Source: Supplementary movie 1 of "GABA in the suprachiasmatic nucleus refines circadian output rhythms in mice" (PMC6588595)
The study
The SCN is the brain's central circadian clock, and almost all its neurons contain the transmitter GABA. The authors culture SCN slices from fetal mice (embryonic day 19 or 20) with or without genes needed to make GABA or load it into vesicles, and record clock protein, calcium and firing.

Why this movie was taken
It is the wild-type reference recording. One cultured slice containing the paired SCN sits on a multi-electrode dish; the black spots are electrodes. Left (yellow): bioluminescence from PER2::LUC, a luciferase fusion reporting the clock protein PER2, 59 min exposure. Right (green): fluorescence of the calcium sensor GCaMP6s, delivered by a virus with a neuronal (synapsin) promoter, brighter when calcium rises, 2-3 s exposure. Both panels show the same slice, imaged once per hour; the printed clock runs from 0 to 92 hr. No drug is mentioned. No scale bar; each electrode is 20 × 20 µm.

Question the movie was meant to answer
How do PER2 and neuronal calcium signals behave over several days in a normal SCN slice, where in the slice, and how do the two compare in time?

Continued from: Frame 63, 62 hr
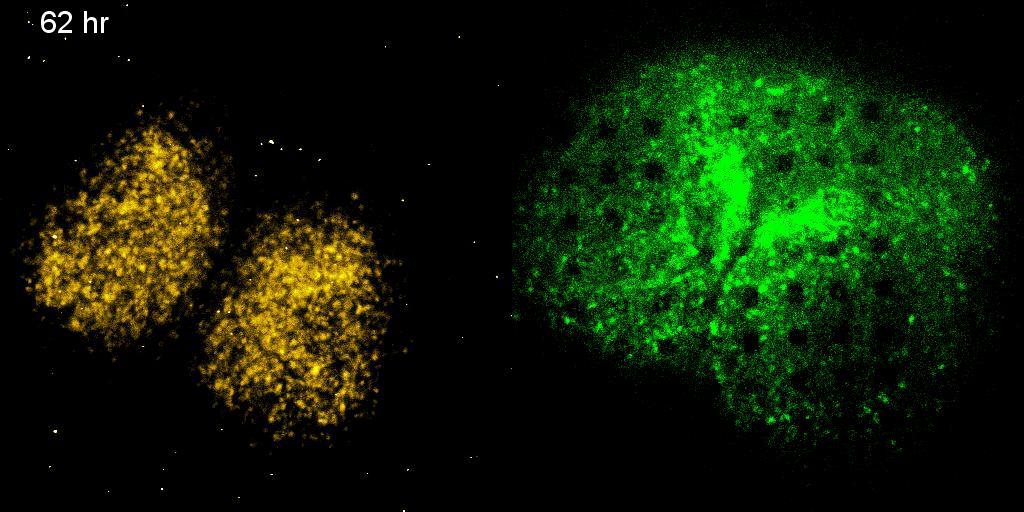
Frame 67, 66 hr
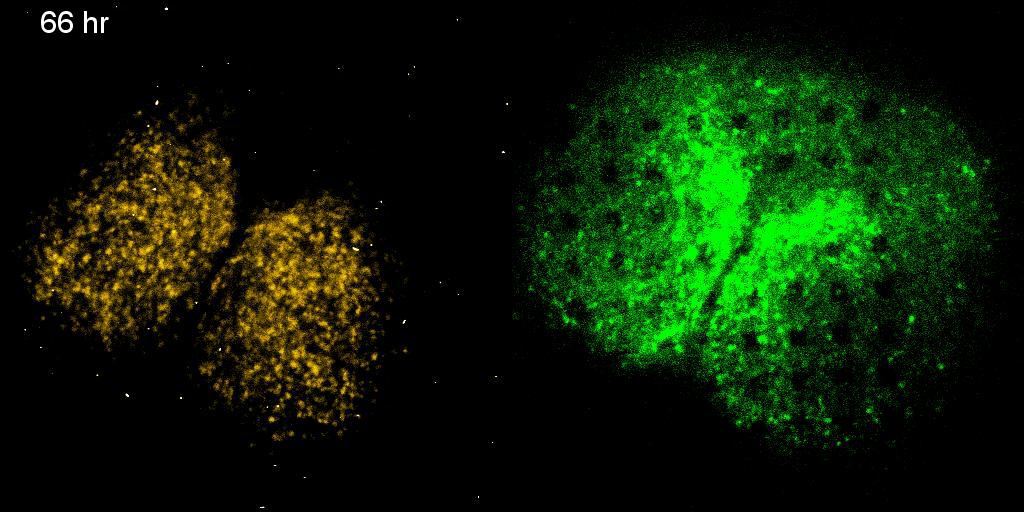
The leaders' calcium rise has reached the followers, while the first cells to restart PER2 synthesis appear along the cleft. From 63 hr, calcium extends down both sides of the midline. Neurons at the ventromedial tip of one nucleus, just turning up at 61-62 hr, brighten quickly and form a dense group by 66 hr. The medial side of the other nucleus fills too, but its ventral and outer part stays low. By 66 hr the dorsal bands are broader but slightly less dense, so the leaders are probably near their crest.

PER2 still falls in central and outer cells. In the dorsomedial rims of both nuclei, however, it bottoms out near 63 hr and returns from about 64 hr, narrowing the cleft by 66 hr. Rim synthesis probably now exceeds degradation, about seven hours after calcium began rising there. The order of recruitment has now recurred in a third recorded sequence.

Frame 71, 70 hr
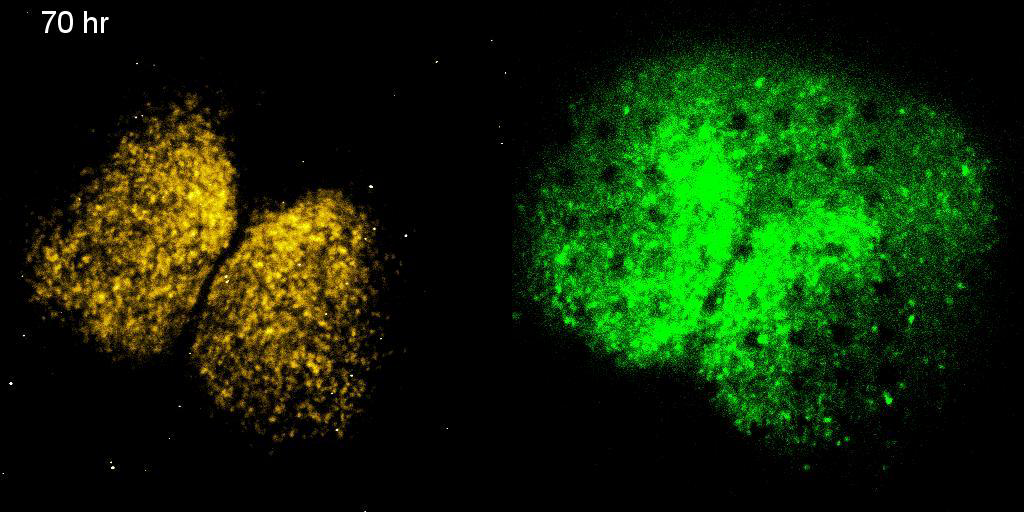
The SCN has turned from clearing PER2 to rebuilding it, and calcium is now high in leaders and followers together. The dorsomedial rims, rising since about 64 hr, gain PER2 each hour, about 24-25 hours after the previous rebound. From about 67 hr the gain spreads to the cells just inside them, and by 70 hr it reaches central cells; the dim strips along one medial rim have filled, and the ventromedial tip of the other nucleus, whose calcium has been rising since 61-62 hr, is filling. Rim PER2 trails rim calcium by seven to eight hours. Probably CLOCK-BMAL1 is driving Per2 again with little repressor left, and the delay reflects transcription, translation and slow protein build-up.

Calcium spreads into central and ventral neurons of one nucleus and ventrally along the medial side of the other, whose outer part gains only a little. That second nucleus's dorsal band broadens but loses density, so its leaders are probably past their crest; saturation hides this in the other. PER2 starts this rise from a lower trough than before, so whether it will reach its earlier level cannot be judged.

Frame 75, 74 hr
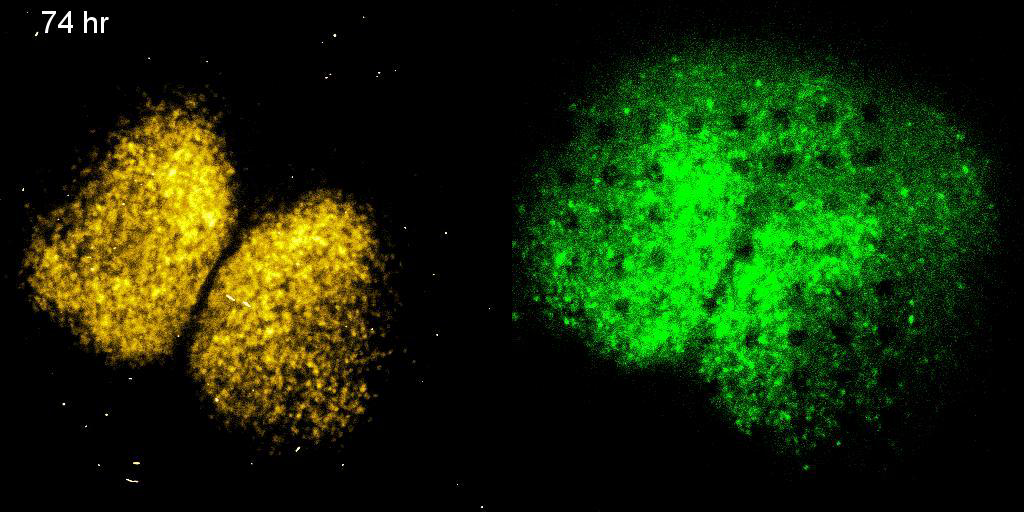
PER2 accumulation now spans both nuclei, while the calcium leaders come off their crest and the followers hold theirs. The dorsomedial rims of both nuclei reach their PER2 crest near 72-73 hr and level off, 24-25 hours after their crest near 48 hr. Elsewhere PER2 still rises hour by hour, and the gaps between cells in the central and ventromedial parts fill in. The ventral and outer part of one nucleus gains too but stays sparser, as in earlier cycles. Outside the rims, synthesis probably still exceeds degradation.

Calcium thins in the dorsal arm of one nucleus and along the dorsal band of the other, while central, midline and ventromedial neurons stay high. Leaders have therefore completed their PER2 build-up as their calcium falls, probably because excitability wanes while Per2 mRNA made earlier is still translated.

The rims' PER2 crest is on time but about 15-20% lower than the previous one. Luciferin loss or a real fall in amplitude could explain this.

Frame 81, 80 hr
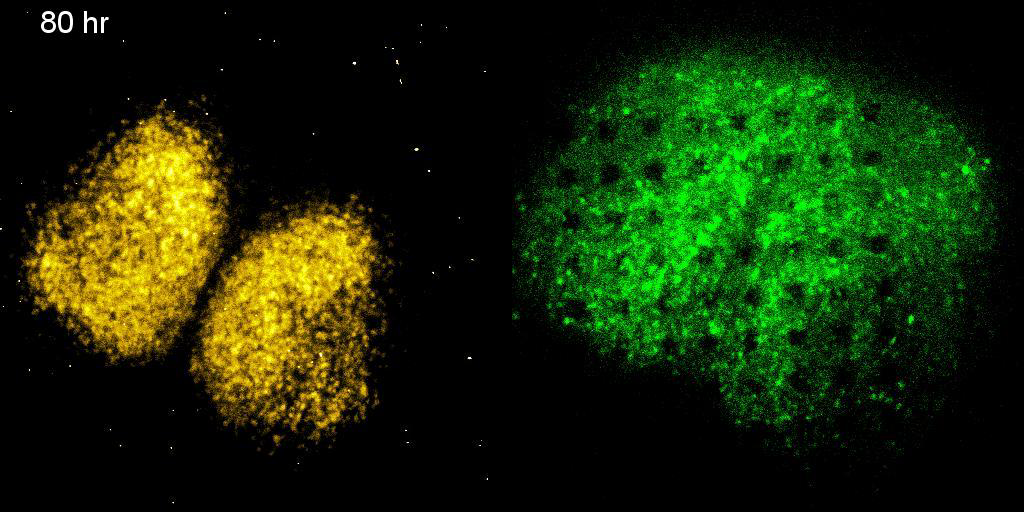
The SCN neurons are leaving their fourth high-calcium phase as PER2 climbs to its crest and begins to clear at the cleft. Calcium falls hour by hour, from the dorsal arm and band first, then along the midline and ventromedially, so by 80 hr the nuclei stand out only weakly from their surroundings. Neurons beyond the dorsal edge instead brighten sharply at 76 hr and then stay fairly bright, which argues against bleaching or dimmer illumination. Similar highs there near 36 and 60 hr also fell outside the SCN's own high-calcium phase, so this tissue seems to cycle roughly opposite to it. In other slices, SCN targets that receive inhibitory SCN input are most active when SCN output is low (PMC7528611); that could apply here. Probably SCN excitability and calcium entry are waning into subjective evening.

PER2 peaks over the whole slice near 77 hr and in central and outer cells near 78-80 hr, well after calcium has begun to fall. The dorsomedial rims have been losing it since about 74 hr, and by 80 hr the medial rims thin and the cleft widens while the interior stays high. Degradation probably overtakes synthesis in the rims first, as in earlier cycles.

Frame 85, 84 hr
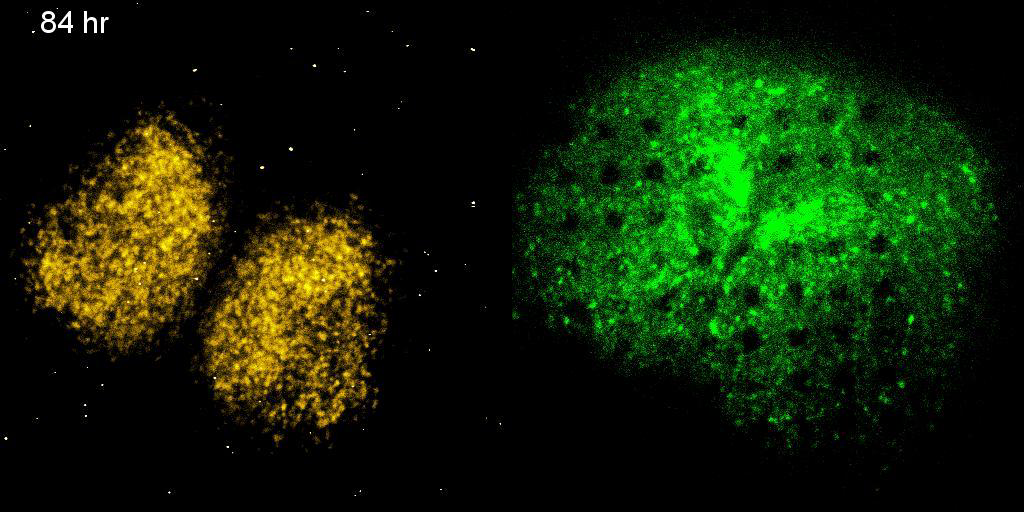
The dorsomedial leaders have started a fifth calcium rise while both nuclei move into PER2 clearance. Calcium climbs at the dorsal end of the cleft in one nucleus by 81 hr and in the other by 82 hr, and by 84 hr both groups are dense and partly saturated. Central and ventral neurons, mainly in the first nucleus, meanwhile dim into separate cells. Followers thus end one cycle as leaders open the next, probably because excitability returns at a different clock time in each region.

PER2 falls hour by hour, thinning along the medial and dorsal rims so that the cleft widens, while a patchy dorsomedial-to-central zone keeps most. Degradation probably now exceeds synthesis in most cells.

Leader onsets near 8, 32, 57 and 81 hr average about 24 hours, and the PER2 crests of the same rims, near 23, 48 and 73 hr, are 24-25 hours apart, so the two rhythms stay locked together.

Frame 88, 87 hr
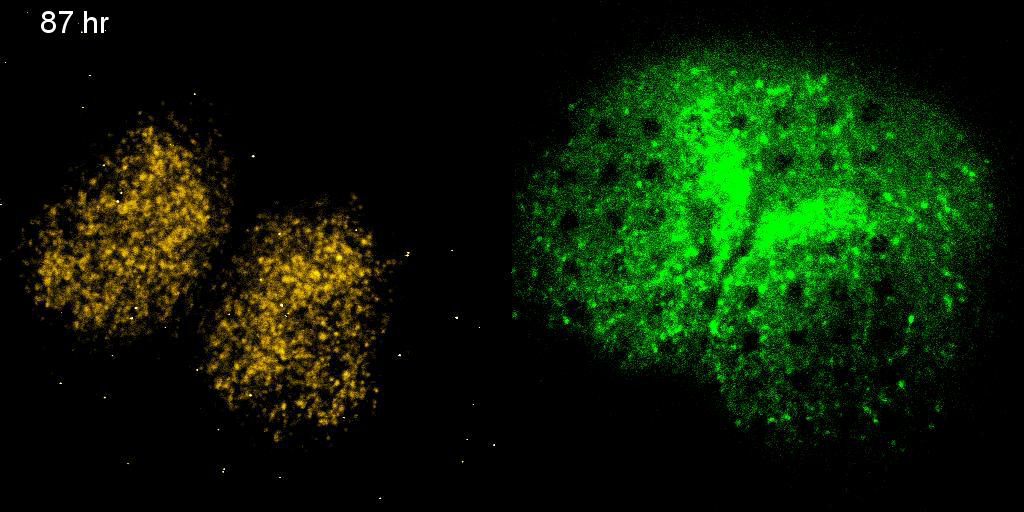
The leaders are recruiting neighbours into the fifth calcium rise while both nuclei keep clearing PER2. From 84 to 87 hr the two dorsomedial calcium groups grow hourly into broad, saturated bands: one extends dorsally and down its side of the cleft, the other outward along its nucleus's dorsal rim. Ventral and outer neurons of that second nucleus stay low. This closely matches 62 hr, about 25 hours earlier, so the direction of recruitment recurs as well as its starting place. Coupling and inherited regional phase differences could both preserve that order.

PER2 falls in both nuclei, and the continuous sheet breaks into separate cells as the medial and ventral margins of one nucleus thin. The second nucleus's sparse outer cells change least, so they probably run later. Degradation still seems to exceed synthesis even where calcium has been rising for five to six hours; no medial rim has clearly refilled, consistent with the roughly seven-hour delay of the previous cycle.

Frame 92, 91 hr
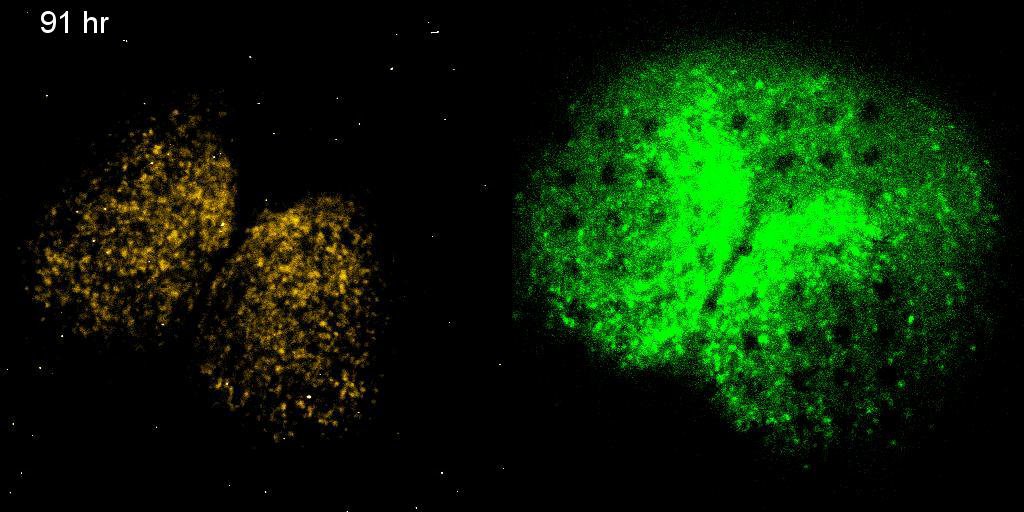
The fifth calcium wave has reached the followers, and the first cells along the cleft are making PER2 again while most of the network still clears it. From 88 hr, high calcium moves down both sides of the midline. Neurons at the ventromedial tip of one nucleus, recovering since about 85 hr, double their signal from 87 to 91 hr and form a dense group, while the medial side of the other nucleus fills. That nucleus's ventral and outer part stays low, and the dorsal leaders remain saturated, so their crest cannot be judged.

PER2 thins further in central and outer cells, but from about 89 hr the dorsomedial edges of both nuclei refill, narrowing the cleft. Synthesis probably exceeds degradation there first, about eight hours after local calcium began rising.

Both events come 24-25 hours after their counterparts in the previous cycle. The phase order is thus retained over nearly four days, with no clear damping of calcium, though how far GABA or other coupling maintains it is untested here.

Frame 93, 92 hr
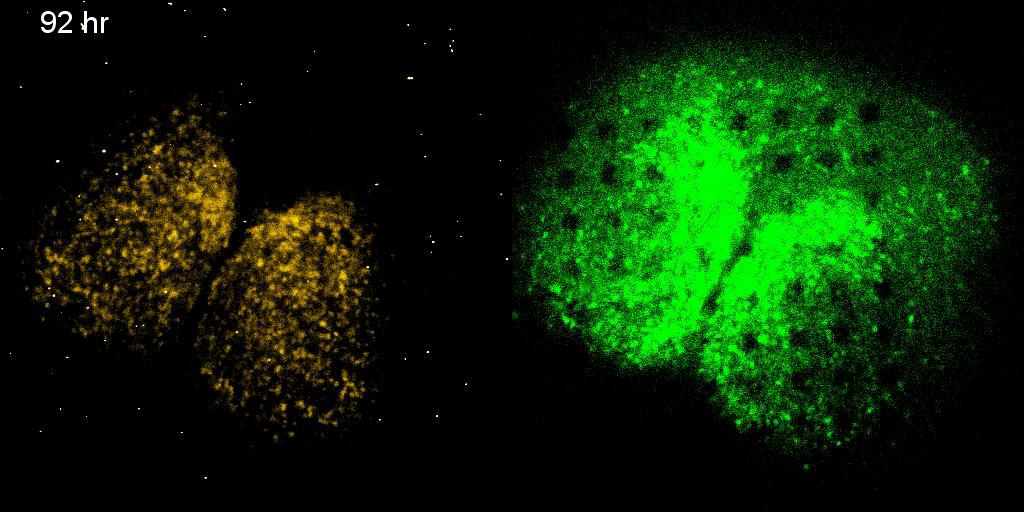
The SCN ends the recording still handing its fifth calcium wave from leaders to followers, as PER2 synthesis restarts behind it. Over this hour, neurons at the ventromedial tip of one nucleus join into a more continuous group, and more cells brighten down the medial side of the other, whose ventral and outer part stays low. That nucleus's dorsal band becomes slightly less solid, so its leaders may be near their crest, though one hour is weak evidence.

PER2 keeps filling in along the dorsomedial edges facing the cleft, while central and outer cells remain sparse. The leaders thus probably rebuild PER2 while their calcium is still high.

Across four days, both rhythms persist at roughly 24 hours, with dorsomedial cells leading and PER2 turning up several hours after calcium. Regional clocks probably set this order and coupling stabilises it, but this wild-type recording alone cannot show what GABA contributes.

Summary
The SCN clock couples a transcription loop, in which PER2 builds up, represses its own gene and is degraded, to rhythms of excitability and calcium. In this slice both outputs cycled for nearly four days. Calcium was falling at the start, then rose again in dorsomedial neurons (orientation inferred) near 8, 32, 57 and 81 hr, about 24 hours apart. Each rise spread down both sides of the midline, began at the ventromedial tip about four to six hours later, and reached central cells last. PER2 crested over the whole slice near 5, 25, 51-52 and 77 hr, but as a sequence: dorsomedial rims first (near 23, 48 and 73 hr), central and outer cells up to eight hours later. It also cleared first from these rims and returned there first, from about 15, 38-39, 64 and 89 hr. Calcium was already falling before PER2 crested. Regional clock phases, probably stabilised by coupling, could keep this order. The recording ended with calcium still spreading and PER2 synthesis restarting along the cleft.

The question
The movie answers clearly that both signals keep a near-daily rhythm (24-25 hours) in the paired SCN, and that calcium leads. The lead is about five to six hours over most of the slice, seven to eight hours in the leading rims and shorter in central cells; other SCN slices gave 4-6 hours (PMC5562299) and about 6 hours (PMC5290527). At 92 hr calcium is high while PER2 is sparse; at 74 hr both are high; by 55 hr calcium has fallen and PER2 is just past its crest. At 32 hr, rim PER2 is clearing as dorsal calcium returns. The spatial answer is partial: dorsomedial cells lead both rhythms, but anatomical orientation is inferred. Exact amplitudes and single-cell phases need quantified traces, because saturation, hourly sampling and PER2's long exposure blur them. GABA's role is not tested here. The companion slice lacking the vesicular GABA transporter also cycles, but its calcium jumps in single hours to as much as nearly three times its neighbouring hours, which this slice does not show; that is one slice of each kind.

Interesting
First, the ventral and outer part of one nucleus looks low in calcium throughout, yet its faint signal still swings about twofold each day, at the same late phase as central cells. Weak sensor expression is therefore more likely than a clock uncoupled from calcium. I am moderately sure. Single-cell traces normalised to a co-expressed reference fluorophore, with peptide staining, could settle it.

Second, later calcium rises saturated more of the leaders (62, 87 and 92 hr), while each PER2 crest was about 15-20% lower than the last (25, 51 and 77 hr) and the troughs fell too. Sensor accumulation and luciferin loss are likely; real amplitude changes are possible. I am fairly sure of the drift. Refreshing luciferin, calibrating calcium and recording firing would test it.

Third, calcium in neurons beyond the dorsal edge also cycled, roughly opposite to the SCN leaders: low near 21, 45 and 66 hr, high near 36, 60 and 81 hr. Brief single-hour rises of 20-45% came on top (35, 41, 48, 51, 76 and 90 hr) and hardly touched the SCN. GABAergic SCN output may inhibit these cells, as it does for targets that peak when SCN output is low (PMC7528611), or they may follow their own clocks. I am moderately sure of the rhythm, less of the cause. Fast imaging with electrode recording, before and after cutting the connection or blocking GABA receptors, would test this.

